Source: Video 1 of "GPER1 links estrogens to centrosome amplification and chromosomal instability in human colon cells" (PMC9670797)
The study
The authors expose human colon cancer lines and a normal colon epithelial line to low concentrations of 17β-estradiol, bisphenol A or diethylstilbestrol, examine centrosomes, mitosis and chromosome number, and test whether the receptor GPER1 has a part in any effect.

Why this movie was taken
It is the solvent control (DMSO, no estrogenic substance) for the live imaging of mitosis; other movies in the set show cells given the substances or nocodazole. The cells are HCT116, a human colorectal cancer line, growing asynchronously and transfected with GFP-tagged histone H2B (green), which marks the chromosomes. Spindles and centrosomes are not labelled. Single panel, 40x objective, z-spacing 2 µm. Images were taken every 2 min; the recording lasted 8 h by the caption (10 h by the methods), and this file has only 20 frames. No clock is seen in the two frames checked, so it is unsure whether the 20 frames are consecutive. Scale bar 5 µm.

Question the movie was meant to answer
How do the chromosomes of a control cell behave during mitosis, and how long does it take?

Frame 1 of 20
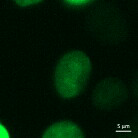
The central HCT116 cell is still in interphase, or at most on the threshold of prophase. Its H2B-GFP fills a smooth oval nucleus of about 10–11 by 16 µm, with only broad, mild differences in density and no separate threads, so the chromatin is largely decondensed and the nuclear envelope is probably intact. H2B is a core nucleosome histone, so the tag reports where DNA is and how tightly it is packed. It cannot tell G1 from G2 here, and the spindle, centrosomes and cell border are unseen. Neighbouring nuclei differ widely in signal, probably from uneven expression after transfection and from differences in focal depth, rather than from DNA content.

In a normal division, condensin compacts the chromosomes, the envelope breaks down, and microtubules from two centrosomes capture the kinetochores and align the chromosomes at the metaphase plate. Unattached kinetochores keep the spindle checkpoint active; once it is satisfied, APC/C triggers cohesin cleavage and the sister chromatids separate. HCT116 is near-diploid and comparatively stable chromosomally, so errors added by a treatment can stand out. This solvent control sets the baseline for alignment, lagging chromosomes and mitotic duration, although timing depends on whether these 20 frames really are 2 min apart.

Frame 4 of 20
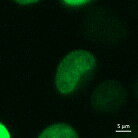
The central cell's nucleus is being dented on one flank while its chromatin stays mostly decondensed. The smooth oval becomes kidney-shaped in steps, with the side facing the dim neighbour flattening and then folding inward, so the waist narrows to about 8 or 9 µm while the length stays near 16 µm. A faint H2B haze remains in the notch, so some chromatin there probably lies out of focus. Tilting or drift of the nucleus through the focal plane could therefore explain part of the change.

A real indentation needs a local force on the lamina. In many cells the centrosome and its microtubules sit in such a notch, and at mitotic entry dynein on the envelope pulls it into folds beside the centrosomes. That is a guess here, since neither is labelled. The H2B texture is slightly more mottled, which would fit late G2 or very early prophase, but no threads are resolved. The still-sharp chromatin boundary suggests the envelope remains intact.

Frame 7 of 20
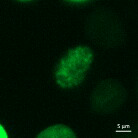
The central cell has entered prophase and its chromosomes are condensing. From frame 5 to frame 7 the even H2B-GFP signal breaks up into bright clumps and short strands separated by darker gaps, while the neighbouring nucleus below stays smooth, so a general change in focus is unlikely to be the cause. In other human cells, CDK1–cyclin B activity and condensin II drive this early compaction inside the nucleus, making each chromosome stiffer and easier to separate.

The notch does not simply fade: it is shallower in frame 5, sharpest in frame 6 just as the clumps appear, and mostly smoothed out by frame 7. A fold that peaks at the start of condensation suits the envelope invaginations reported beside centrosomes at the G2–M transition (PMC10791920), but a rocking, tilted nucleus would look the same. By frame 7 the opposite flank has become ragged, with small bays between chromatin clumps. Chromosomes lying against the envelope could produce that outline, as could microtubules pulling on it or the envelope starting to break down. The chromatin still keeps its nuclear-sized oval, about 16 µm long, with no sign of alignment, so late prophase or the very start of prometaphase fits best.

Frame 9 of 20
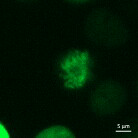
The central cell has passed into prometaphase: its envelope has most likely broken down between frames 7 and 8, because the chromosomes lose the smooth nuclear oval in that single step. The H2B mass shortens from about 16 to 12–13 µm and its edge becomes jagged, with condensed arms projecting outward by frame 9. No chromosome sits clearly apart from the group.

The chromosomes now surround a dimmer centre, with the densest arc on the side facing the dim neighbours. In other human cells, early prometaphase chromosomes form a ring around the growing spindle, as dynein and microtubules draw kinetochores inward while chromokinesins push arms outward. That probably applies here, with the spindle partly end-on. However, a weak gap was already present in frame 7, so chromosomes kept at the former nuclear periphery, or a former nucleolar site, could also leave this space. There is no plate yet, so the checkpoint is presumably still active.

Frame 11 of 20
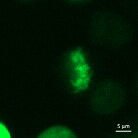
The central cell is gathering its chromosomes into a plate, so it is now in late prometaphase. Most of the change comes between frames 9 and 10, when the H2B mass narrows from about 9 to 6–7 µm and the dimmer centre disappears. By frame 11 it is a band about 15 µm long and 5–6 µm wide. In other human cells, kinetochore microtubules, the kinetochore motor CENP-E and chromokinesins such as Kid and Kif4A bring about this congression, while the kinesin-8 Kif18A damps oscillations of bi-oriented chromosomes near the equator (PMC5372006).

The band lies nearly edge-on, which puts the spindle axis probably across it, close to the image plane. That weakens my earlier idea of a partly end-on spindle, unless the spindle has rotated since. The plate is still bowed and uneven, with both ends lagging toward the side away from the dim neighbours. On that side a faint, blurred H2B patch lies about 5 µm from the plate's midline in frame 10 and becomes a broader haze against the plate by frame 11. It may be a chromosome or two out of focus and still on the way to the plate, or the lower part of a tilted plate. No sharp misaligned chromosome is resolved, and the sisters have not separated, so the checkpoint is probably still on.

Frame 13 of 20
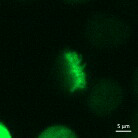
The central cell has reached metaphase, or is a step short of it: its chromosomes now form a compact, nearly straight plate. The last alignment takes both steps: between frames 11 and 12 the dense core of the H2B band narrows from about 4.5 to under 4 µm, and the bow then flattens most between frames 12 and 13, to about half its frame-11 depth. The plate also turns by a few degrees, which may be spindle rocking by cortical dynein pulling on astral microtubules, or simply cell movement, since the dim neighbours shift a little too.

Short spikes along the flank facing those neighbours, and one at an end of the plate, are probably chromosome arms, which polar ejection forces need not hold flat even when kinetochores are aligned. The haze on the other flank persists, favouring a plate tilted in depth over late-aligning chromosomes. No stray chromosome or sister separation is seen, so cohesin still holds; checkpoint status is unknown. If frames are 2 min apart, envelope breakdown to plate took about 10 min.

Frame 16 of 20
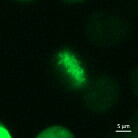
The central cell is holding in metaphase while its plate turns: sister chromatids have not visibly separated by frame 16. The H2B plate swings by roughly 15–20°, mostly between frames 13 and 14. The plate and its neighbours shift together by about 1 µm, but a shared shift cannot turn the plate, so spindle or whole-cell rotation is more likely. In other human cells, cortical NuMA–dynein pulls on astral microtubules to orient the spindle. That is probable here, though neither is labelled.

The spike at one plate end is gone by frame 14, while short projections appear at the other end by frame 16, which fits chromosome arms moving or passing through focus. The haze on one flank weakens, as if the plate's tilt were changing. The plate is slightly broader at frame 16, but shows no central split, so this is not evidence of anaphase. Kinetochores may be completing attachment, or APC/C may already be acting. If frames are 2 min apart, metaphase has lasted about 8 min.

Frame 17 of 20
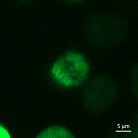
The central cell has most likely entered anaphase: between frames 16 and 17 its single H2B plate is replaced by two denser arcs, roughly parallel to the old plate and about 7 µm apart. In other human cells, APC/C–Cdc20 triggers securin and cyclin B destruction, separase cuts cohesin, and shortening kinetochore fibres plus spindle elongation part the sisters. If the interval is 2 min, the sets part at 3.5 µm/min or more, nearly 2 µm/min each. That is plausible for human anaphase, since early spindle elongation alone runs near 2.4 µm/min in RPE-1 cells (PMC8098747).

Weaker H2B signal joins the arcs at both ends, enclosing a dim centre. Long trailing arms would produce this: in RPE-1 cells with sister kinetochores 7 µm apart, the telomeres of chromosome 1 are still only about 1 µm apart (PMC11346515). Lagging or bridging chromatin cannot be excluded. The farther arc is more diffuse, probably because the spindle is tilted. A metaphase plate turned face-on would also look like a ring, but it should keep the plate's width of about 11–12 µm in every direction; the chromatin has instead narrowed to about 9 µm across the division axis, and a face-on plate explains the paired arcs less well. If intervals are 2 min, envelope breakdown to anaphase took about 18 min.

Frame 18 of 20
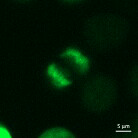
The central cell is now clearly in mid to late anaphase: its sister chromatids have become two separate sets, with an almost signal-free gap between them. The weaker H2B signal that joined their ends in frame 17 is gone, which supports trailing chromosome arms that have since been pulled clear. It also makes a metaphase plate turned face-on in frame 17 very unlikely, since the sisters would then have had to split, move apart and swing round within one interval.

The sets move from about 7 to 9–9.5 µm apart, a smaller step than the initial split. If the interval is 2 min, that is about 1 µm/min. In other human cells, kinetochore-fibre shortening and spindle elongation share this movement, with elongation driven largely by midzone microtubule sliding through EG5 and PRC1–KIF4A (PMC8098747); the mix here is a guess. Both sets have ends trailing toward the midzone, as expected when kinetochores lead and arms drag. Their denser, narrower form probably comes from arms being drawn in beside the kinetochores, or from better focus; tighter packing is less likely, since chromatin density did not rise during anaphase in RPE-1 cells (PMC11346515).

No lagging chromosome or H2B-positive bridge is resolved, although out-of-focus or histone-free threads could be missed. Cytokinesis cannot be judged without a cell-border marker.

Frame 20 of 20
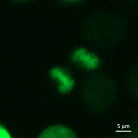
The central cell has reached late anaphase, probably early telophase. Its two chromosome sets are still moving apart but have slowed, from about 9–9.5 to just over 10 µm, or roughly 0.3 µm/min if frames are 2 min apart. Most of the separation was therefore over by frame 18, and what remains fits the slow end of spindle elongation, although the spindle is unseen and a change in tilt could hide some of it.

By frame 20, the ends of each set no longer trail toward the midzone. Instead, each set has a poleward notch, deeper in the nearer one. In other human cells, late-anaphase chromatin curves around the spindle pole, which is probable here. The sets also grow broader, rounder and somewhat dimmer between frames 19 and 20. Chromosomes in RPE-1 cells swell in late anaphase before the envelope is deposited (PMC11346515), so early decondensation could explain this, as could tilt or focus.

No H2B-positive bridge or lagging chromosome is resolved, and the gap has fallen to nearly background. This control cell therefore aligned and segregated its chromosomes without visible error, taking about 18 min from envelope breakdown to anaphase if the interval is 2 min. The movie stops before interphase nuclei re-form, and cytokinesis remains unseen. One cell cannot set the range.

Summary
A mitotic cell compacts its chromosomes, attaches them to a bipolar spindle, and holds sisters together until the checkpoint lets APC/C and separase release them. H2B-GFP shows only the chromosomes; these mechanisms come from other work. Times assume consecutive frames 2 min apart. This HCT116 cell started with largely decondensed chromatin (0 min). Its nucleus was notched by about 6 min, most sharply at 10 min (frame 6) as condensation began, and the notch had mostly smoothed out by 12 min. Condensation was clear by then (frame 7). The envelope most likely broke down at 12–14 min, judged from loss of the smooth nuclear outline. Chromosomes surrounded a dimmer centre at 16 min, then congressed into a plate by 22–24 min (frames 12–13). The plate turned but held until 30 min. Sisters were separating, about 7 µm apart, by 32 min (frame 17), and the sets were clearly apart, at 9–9.5 µm, by 34 min. Separation then slowed, reaching just over 10 µm at 38 min, in late anaphase or early telophase. Cytokinesis and return to interphase were not seen.

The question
The movie answers the question partly. For chromosome behaviour the answer is fairly clear: this control cell condensed (frames 5–7), congressed (9–12), held one plate (13–16) and split it into two sets (17–20). A faint blurred patch beside the forming plate in frame 10 may have been a late chromosome out of focus, but it did not persist as a separate body. No lagging chromosome or bridge was resolved, although thin or out-of-focus ones could be missed. Duration is conditional. Envelope breakdown (frames 7–8) to anaphase (16–17) took about 18 min, of which about 10 min was plate formation and 8 min metaphase, if frames are 2 min apart. The anaphase speed at that interval is plausible for human cells, and a diethylstilbestrol-treated cell from the same study passes from plate to ring to sets about 9 µm apart in the same number of frames, so the two files probably share one interval. Total mitotic time is unknown because the movie ends before exit. One cell cannot give the normal range or show any treatment effect.

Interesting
The spindle may rotate toward the nuclear long axis of late prophase. The axis across the plate lay about 50° from that long axis in frame 10, turned by 25–30° between frames 13 and 20, and ended within about 10–15° of it. The nucleus itself had turned by 15–20° between frames 1 and 4, so the match is to late prophase, not to frame 1. In RPE-1 cells prophase centrosomes sit on the shortest nuclear axis (PMC10791920), so a later turn by cortical dynein would be needed; coincidence is also possible. I am fairly sure of the turn, but not of its cause. Labelled tubulin and membrane in many cells, with NuMA or LGN depletion, would test it.

The nuclear notch appeared before visible condensation, was sharpest in frame 6 as condensation began, and was mostly gone by frame 7. It may mark a centrosome with dynein pulling on the envelope, or just tilt. Confidence is low. Imaging lamin and centrin in full z-stacks, with and without dynein inhibition, would decide.

Chromatin joined the ends of the separating sets in frame 17 and was gone in frame 18. Long peripheral arms, or sisters still catenated, could separate last. I think arms are likelier, because telomeres of a long chromosome stay about 1 µm apart when sister kinetochores are 7 µm apart in RPE-1 cells (PMC11346515). Faster z-stacks, PICH staining for ultrafine bridges and mild topoisomerase II inhibition would distinguish them.

